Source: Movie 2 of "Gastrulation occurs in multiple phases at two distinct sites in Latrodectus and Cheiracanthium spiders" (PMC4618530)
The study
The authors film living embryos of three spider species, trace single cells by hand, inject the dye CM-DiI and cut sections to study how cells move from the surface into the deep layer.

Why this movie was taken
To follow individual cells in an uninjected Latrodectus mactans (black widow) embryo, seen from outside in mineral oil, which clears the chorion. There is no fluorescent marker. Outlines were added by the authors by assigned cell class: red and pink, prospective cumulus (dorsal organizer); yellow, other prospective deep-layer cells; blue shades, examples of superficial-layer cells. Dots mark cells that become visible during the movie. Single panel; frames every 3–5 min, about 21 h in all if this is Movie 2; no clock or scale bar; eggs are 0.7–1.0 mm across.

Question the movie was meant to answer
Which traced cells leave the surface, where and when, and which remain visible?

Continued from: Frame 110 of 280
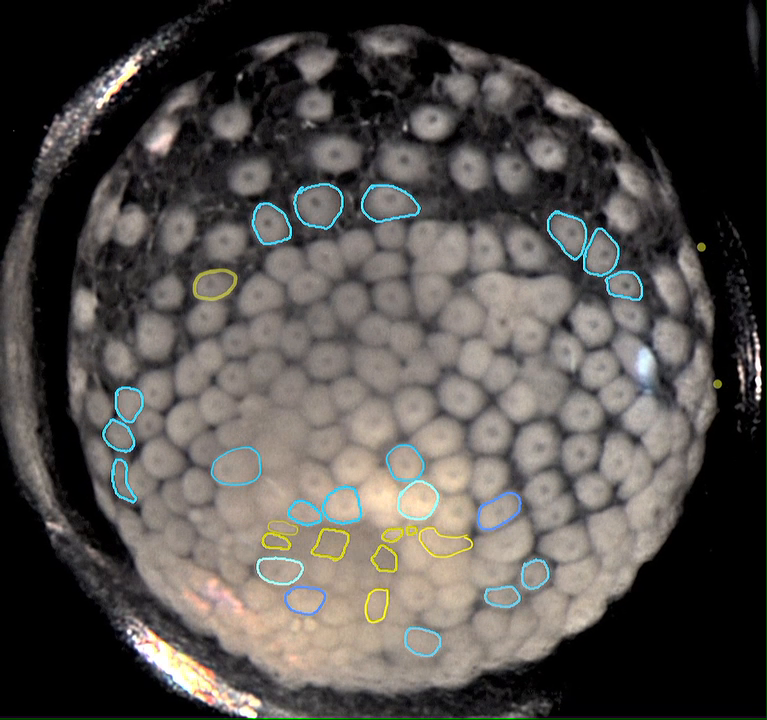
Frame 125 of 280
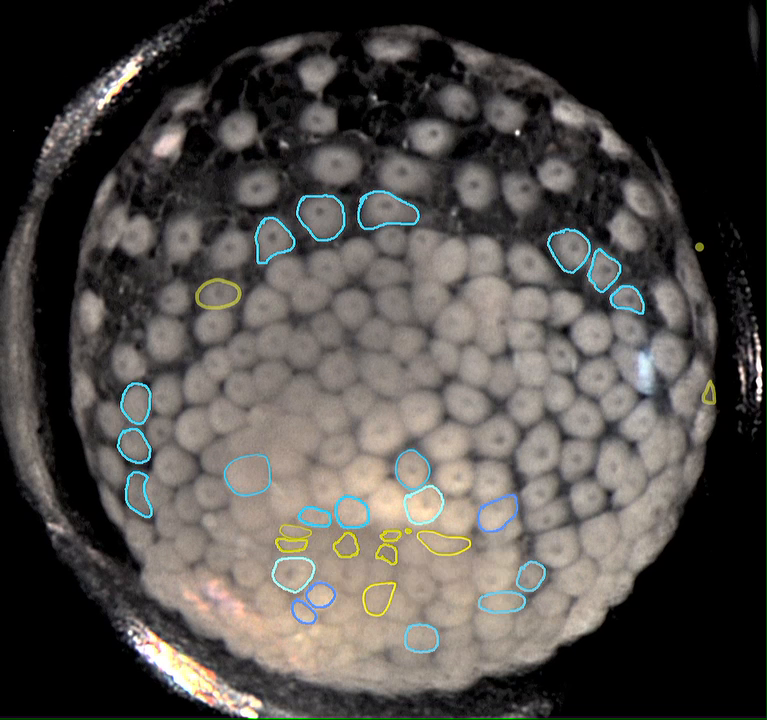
With the prospective cumulus gone, ingression of other deep-layer cells pauses at the visible surface: over roughly 45 to 75 minutes all nine of their outlines persist, including the narrowing flank cell I expected to leave soon. Constriction probably continues, because the squarish cell on one side of the vacated spot gradually loses much of its exposed surface and the tiny pair stays tiny. A deep-layer cell farther to the disc side widens instead.

The tissue keeps converging. Deep-layer and superficial cells on one flank move inward together, while the other flank barely shifts, and cells bordering the yolky region advance. The remaining deep-layer cells thus draw together across the cumulus exit site. At the opposite limb, another deep-layer cell comes into view by frame 120, so this class also includes cells starting far away; slight rolling may help reveal it.

A superficial cell beside the group divides between frames 117 and 120. Both daughters remain visible, and together they roughly keep the parent's surface, so division here does not lead to prompt ingression.

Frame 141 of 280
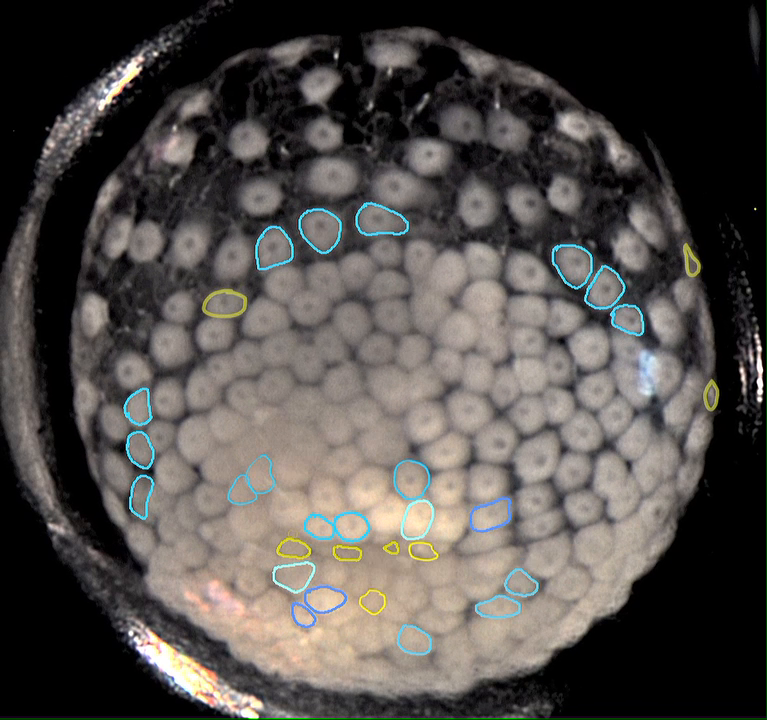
Ingression of the other deep-layer cells resumes: over roughly 48 to 80 minutes, their outlines around the former cumulus site fall from eight to six. In the central trio, the dot-sized cell goes first, by frame 127, and its neighbour dwindles to a dot before leaving between frames 136 and 137.

On the flank, the sliver against the leading superficial cells, the cell I expected to leave earlier, gets close without leaving. Its surface shrinks by about two thirds by 133, drops from view at 137 and 138, then reappears as a trace at 139 to 141. Its partner widens meanwhile and probably covers it for a time. A brief disappearance is therefore not proof of ingression.

Two more deep-layer cells lose much of their exposed surface, including the broad one that widened when the cumulus finished leaving. That widening therefore did not exempt it from probable constriction.

Leading superficial cells close in from the large-celled side, while one on the disc side widens, probably helping seal the surface. A traced superficial cell divides between 136 and 138, and both daughters stay visible. Another distant deep-layer cell comes into view at the limb by 136.

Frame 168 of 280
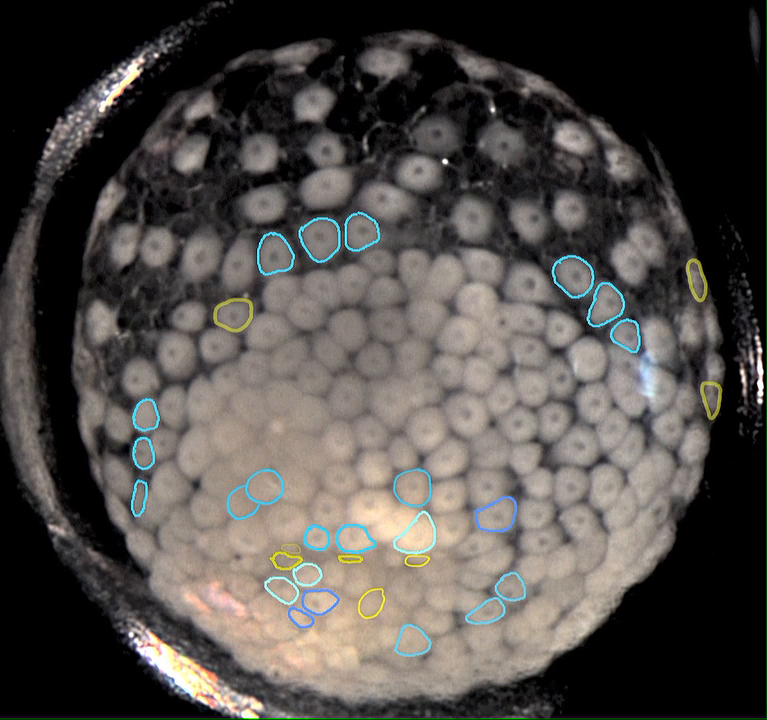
Constriction of the other deep-layer cells continues, but over roughly 81 to 135 minutes only one traced cell leaves: the tiny cell in the row, gone by frame 142, which takes the count near the former cumulus site from six to five.

The flank sliver that had nearly vanished now reopens. It is a trace at 141, widens by 143, narrows again by about 148, reopens by about 162 and is still visible at the end, beside its larger partner. The cell may be constricting in pulses, or neighbours may cover and uncover it, but near-complete loss of surface is clearly reversible.

Two more cells in the row flatten, one to a sliver, yet both persist. The deep-layer cell farther to the disc side instead lengthens, so it is not yet constricting.

Superficial cells on the large-celled side keep advancing while disc-side cells hardly move, and one flank draws inward. The leading superficial cell beside a flattening deep-layer cell broadens, probably covering surface that cell gives up. Another superficial cell divides between frames 150 and 152, and both daughters stay outside.

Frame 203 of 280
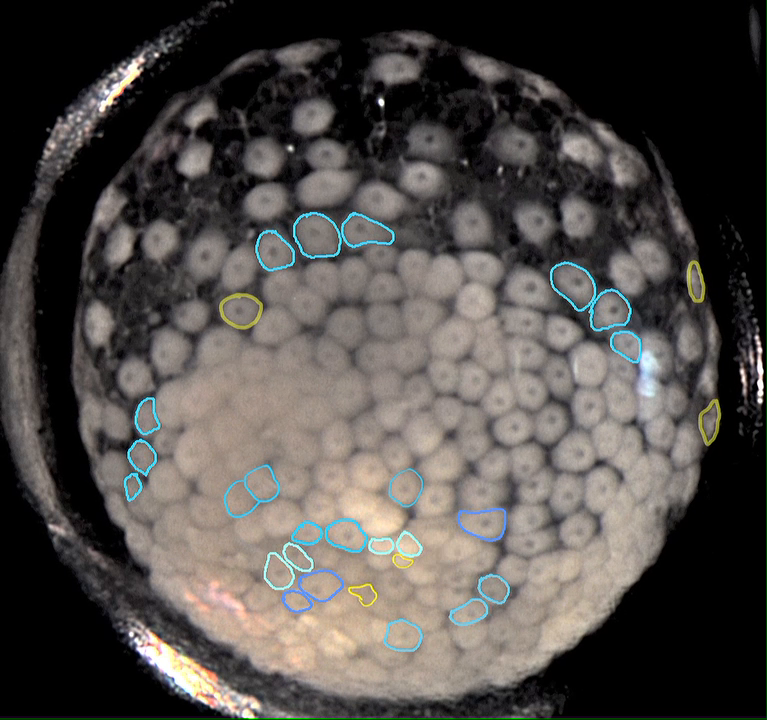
The remaining deep-layer cells near the former cumulus site are now internalizing quickly: over roughly 105 to 175 minutes their outlines fall from five to two. The middle sliver leaves by frame 172. The flank sliver that once vanished and reopened shrinks to a trace and is gone at 175, this time without returning. Its partner widens over frames 175 to 177, perhaps stretching over the vacated spot, then collapses to a dot by 180 and is gone at 181. That quick sequence fits two separate exits better than merging.

The disc-side cell, which I judged not yet constricting, now shrinks and becomes notched, so constriction has probably reached it. The other survivor narrows to a dot by 185, then partly widens, again showing that shrinkage is reversible.

Superficial cells on either side of the vacated flank spot come nearly into contact, probably sealing it. This time the advance comes mostly from the disc side and the opposite flank, while the large-celled front hardly moves. The shrinking superficial cell beside the dot-like survivor divides between 200 and 203, and both daughters stay outside. The three distant deep-layer cells also remain.

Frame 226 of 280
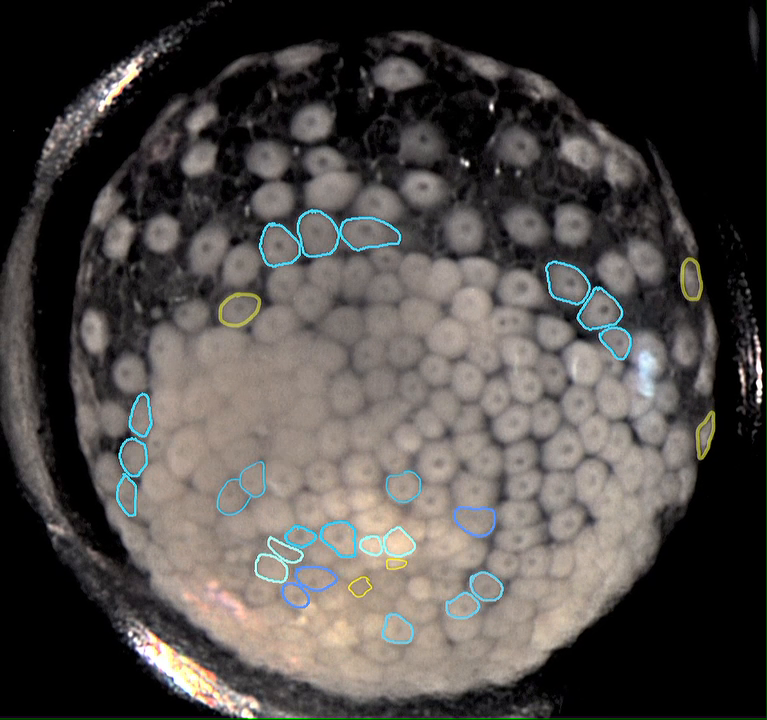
Ingression pauses again. Over roughly 70 to 115 minutes, both remaining deep-layer cells near the former cumulus site stay at the surface, even though each exposes very little of itself. The notched disc-side cell dwindles to a dot by frame 211, then reopens partway by 226. Its neighbour fluctuates and ends as a flat sliver. The cells probably constrict in pulses, or are squeezed and released by neighbours; either way, a minimal surface does not commit them to immediate exit.

The superficial cells keep closing in. Those on the disc side edge toward the site while the large-celled front barely moves, so the gap across the survivors narrows. Beside the sliver, the recently divided superficial daughters both expose more surface, probably sharing the job of sealing. Both flanks otherwise drift sideways together, which fits a slight roll rather than flank convergence.

The three distant deep-layer cells also persist, with no sustained shrinkage, so they show no sign of sinking yet.

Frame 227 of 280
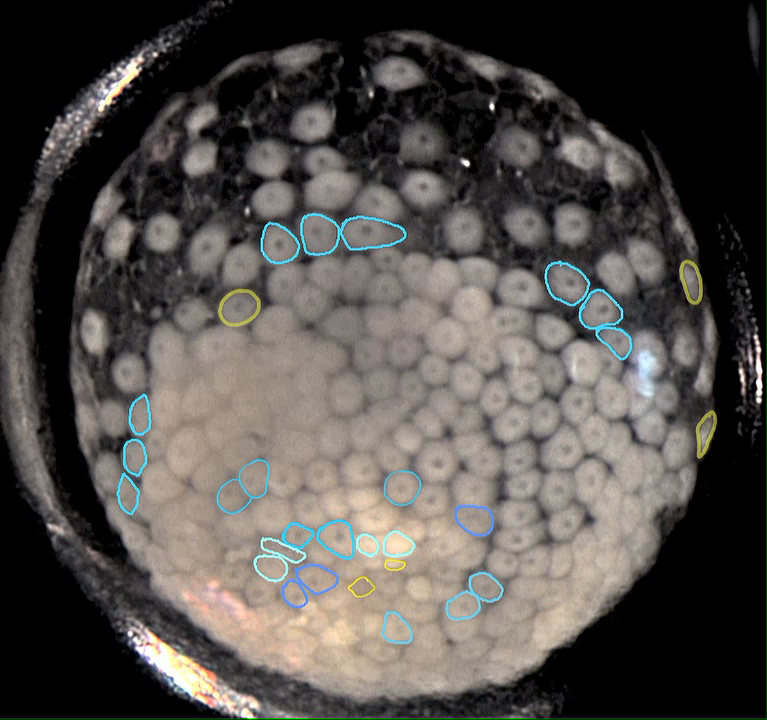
No traced cell enters or leaves the surface in this single step of a few minutes, so the pause in ingression continues. Both remaining deep-layer cells near the former cumulus site keep small surfaces, one still a flat sliver. Their slight changes, and the flattening of one superficial cell on the flank, are within tracing error and do not show a new constriction pulse. The three distant deep-layer cells also stay outside, and the one at the disc margin keeps its broad surface against its neighbours.

Between that cell and the former cumulus site, a broad patch of untraced cells shows faint borders and few distinct nuclei in both frames, unlike the crisp cells beside it. These cells may be dividing together, or internalized cells beneath may be blurring the contrast. Only borders returning around smaller, more numerous cells would favour division, and this step is too short to tell.

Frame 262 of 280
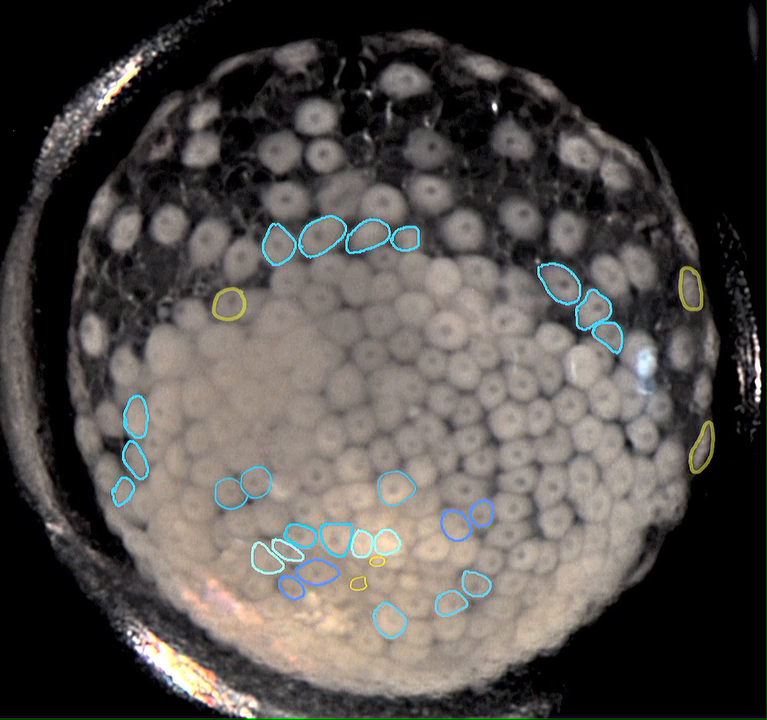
The last two deep-layer cells near the former cumulus site stay outside while their surfaces fluctuate and finally shrink: over roughly 105 to 175 minutes both end small and draw closer together. The disc-side cell first widens to its largest around frame 241, is still broad near 247, and becomes a dot only by about 254, with small swings afterward. Its neighbour widens briefly near 233 and is a dot by about 245. Both therefore probably constrict in unsynchronized pulses, or are squeezed and released by neighbours. Superficial cells around them probably take over the surrendered surface; a narrow one on the flank widens, as does another beside the dots. Much of the remaining sideways drift fits slight roll.

Two other superficial cells divide without ingressing. One near the site splits by frame 233, and its daughters separate. Another, at the disc margin, stretches for a long time before dividing between 252 and 253.

The distant deep-layer cell at the disc margin exposes less surface between 250 and 256, then rounds up. It may be constricting, but division with one traced daughter, or overlap, is also possible.

The blurred central patch persists without borders returning around smaller cells, so joint division now looks unlikely. Internalized cells beneath are a better guess, though weak focus could contribute.

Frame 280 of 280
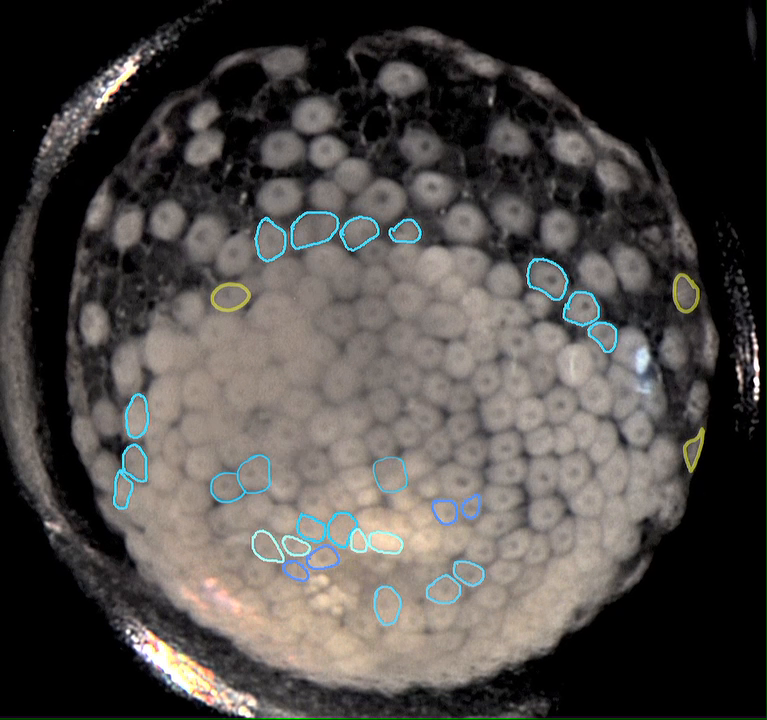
Internalization of the traced deep-layer cells around the former cumulus site is now complete: over roughly 54 to 90 minutes, the last two leave one after the other. The smaller cell goes between frames 274 and 277. Its partner briefly widens around 274, then shrinks and is gone by 280. Both spent a long time as dots, which fits probable apical constriction with loosely timed ingression.

Superficial cells on both flanks and the disc side draw together, and one beside the site lengthens, probably sealing it. Every traced superficial cell or daughter remains outside, so staying outside is consistent for this class even where cells shrank or divided.

The three distant deep-layer cells also remain. The lower one at the limb narrows to a wedge, perhaps constricting, though slight roll could foreshorten it.

Among the large outer cells, a blurred mass resolves into two rounded cells by 271, probably a division. Borders partly return in the blurred disc patch, around cells that are not clearly smaller. That argues further against joint division, and weak focus now seems as plausible as cells underneath.

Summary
The widow spider embryo, probably the brown widow *Latrodectus geometricus*, builds its deep layer by moving selected surface cells inward one at a time, while the remaining sheet converges and closes over them. At 3–5 minutes per frame the movie spans about 14–23 h.

Ingression begins at frames 17–20 (about 1–1.5 h), when the two smallest prospective cumulus cells disappear after narrowing. All twelve original cumulus cells and the traced daughters have gone by frame 107 (about 5–9 h). Other deep-layer cells near the site begin leaving at frame 71 (about 3.5–6 h), overlapping with the cumulus. Most leave later, the last between frames 275 and 280. Exits come in irregular bouts. Shrinkage beforehand fits apical constriction, although pressure or overlap from neighbours could contribute.

Meanwhile, spaced cells became a crowded sheet, and the sparse, yolky side became sharply distinct. Convergence and division are both visible; in *Parasteatoda* the disc forms mainly as cells shrink and extrude yolk, even when division is blocked (PMC4982120), so condensation probably contributes here too. Some slight rolling and two jolts of the field, at frames 9–10 and 52–53, add shared shifts. Superficial cells drew together over the site, so no lasting hole opened.

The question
Near the disc's condensed region, all prospective cumulus cells leave first (frames 17–107), followed, with overlap, by the other deep-layer cells gathered there (frames 71–280). They leave around one site, which convergence keeps supplying. Every traced superficial cell or daughter remains visible, as do three distant deep-layer cells, two of which appeared at the limb during the movie.

The movie answers clearly for surface departure near this site (compare frames 1, 86, 168 and 280), but only partly overall. It cannot show where cells go underneath, and it ends before the distant cells act. A later film of what appears to be the same embryo shows three similarly placed cells vanishing at the disc rim, so a second exit site probably opens after this movie. The outlines are hand-traced and assigned by class, so some exit times and divisions remain uncertain.

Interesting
1. Sister cells shared a layer but not a schedule. Daughters of superficial cells stayed outside, whereas presumed deep-layer sisters exited separately: a cumulus pair by frames 64 and 75, and a pair beside the cumulus by 127 and 137. Layer choice may be set by lineage or position before division, with timing set locally. Moderate confidence, because these divisions were inferred from outlines. Nuclear-labelled lineage tracing plus transplantation could separate lineage from position.

2. Tiny surfaces could persist, reopen, or even vanish and return. One flank deep-layer cell dropped from view at frames 137–138, reopened by 143 and left only at 175; the last two cells also fluctuated (frames 203–280). Constriction may be pulsed and reversible, with a separate step releasing the cell. Moderate confidence in the fluctuation, low in its cause. Live membrane and myosin imaging, with laser cuts of neighbours, would distinguish active pulses from covering or squeezing.

3. The three distant deep-layer cells end near the edge of the compact sheet, on the same margin as superficial cells that stay outside (frame 280). In the later film, two cells at the limb and one at the upper margin disappear one after another, while traced superficial neighbours persist; *Parasteatoda* cells also enter at the rim (PMC4982120). Fairly high confidence that the distant cells are rim cells waiting their turn, lower that each is the same cell, because the films do not join. Continuous imaging across the gap, dye labelling of margin cells and sections could test it.

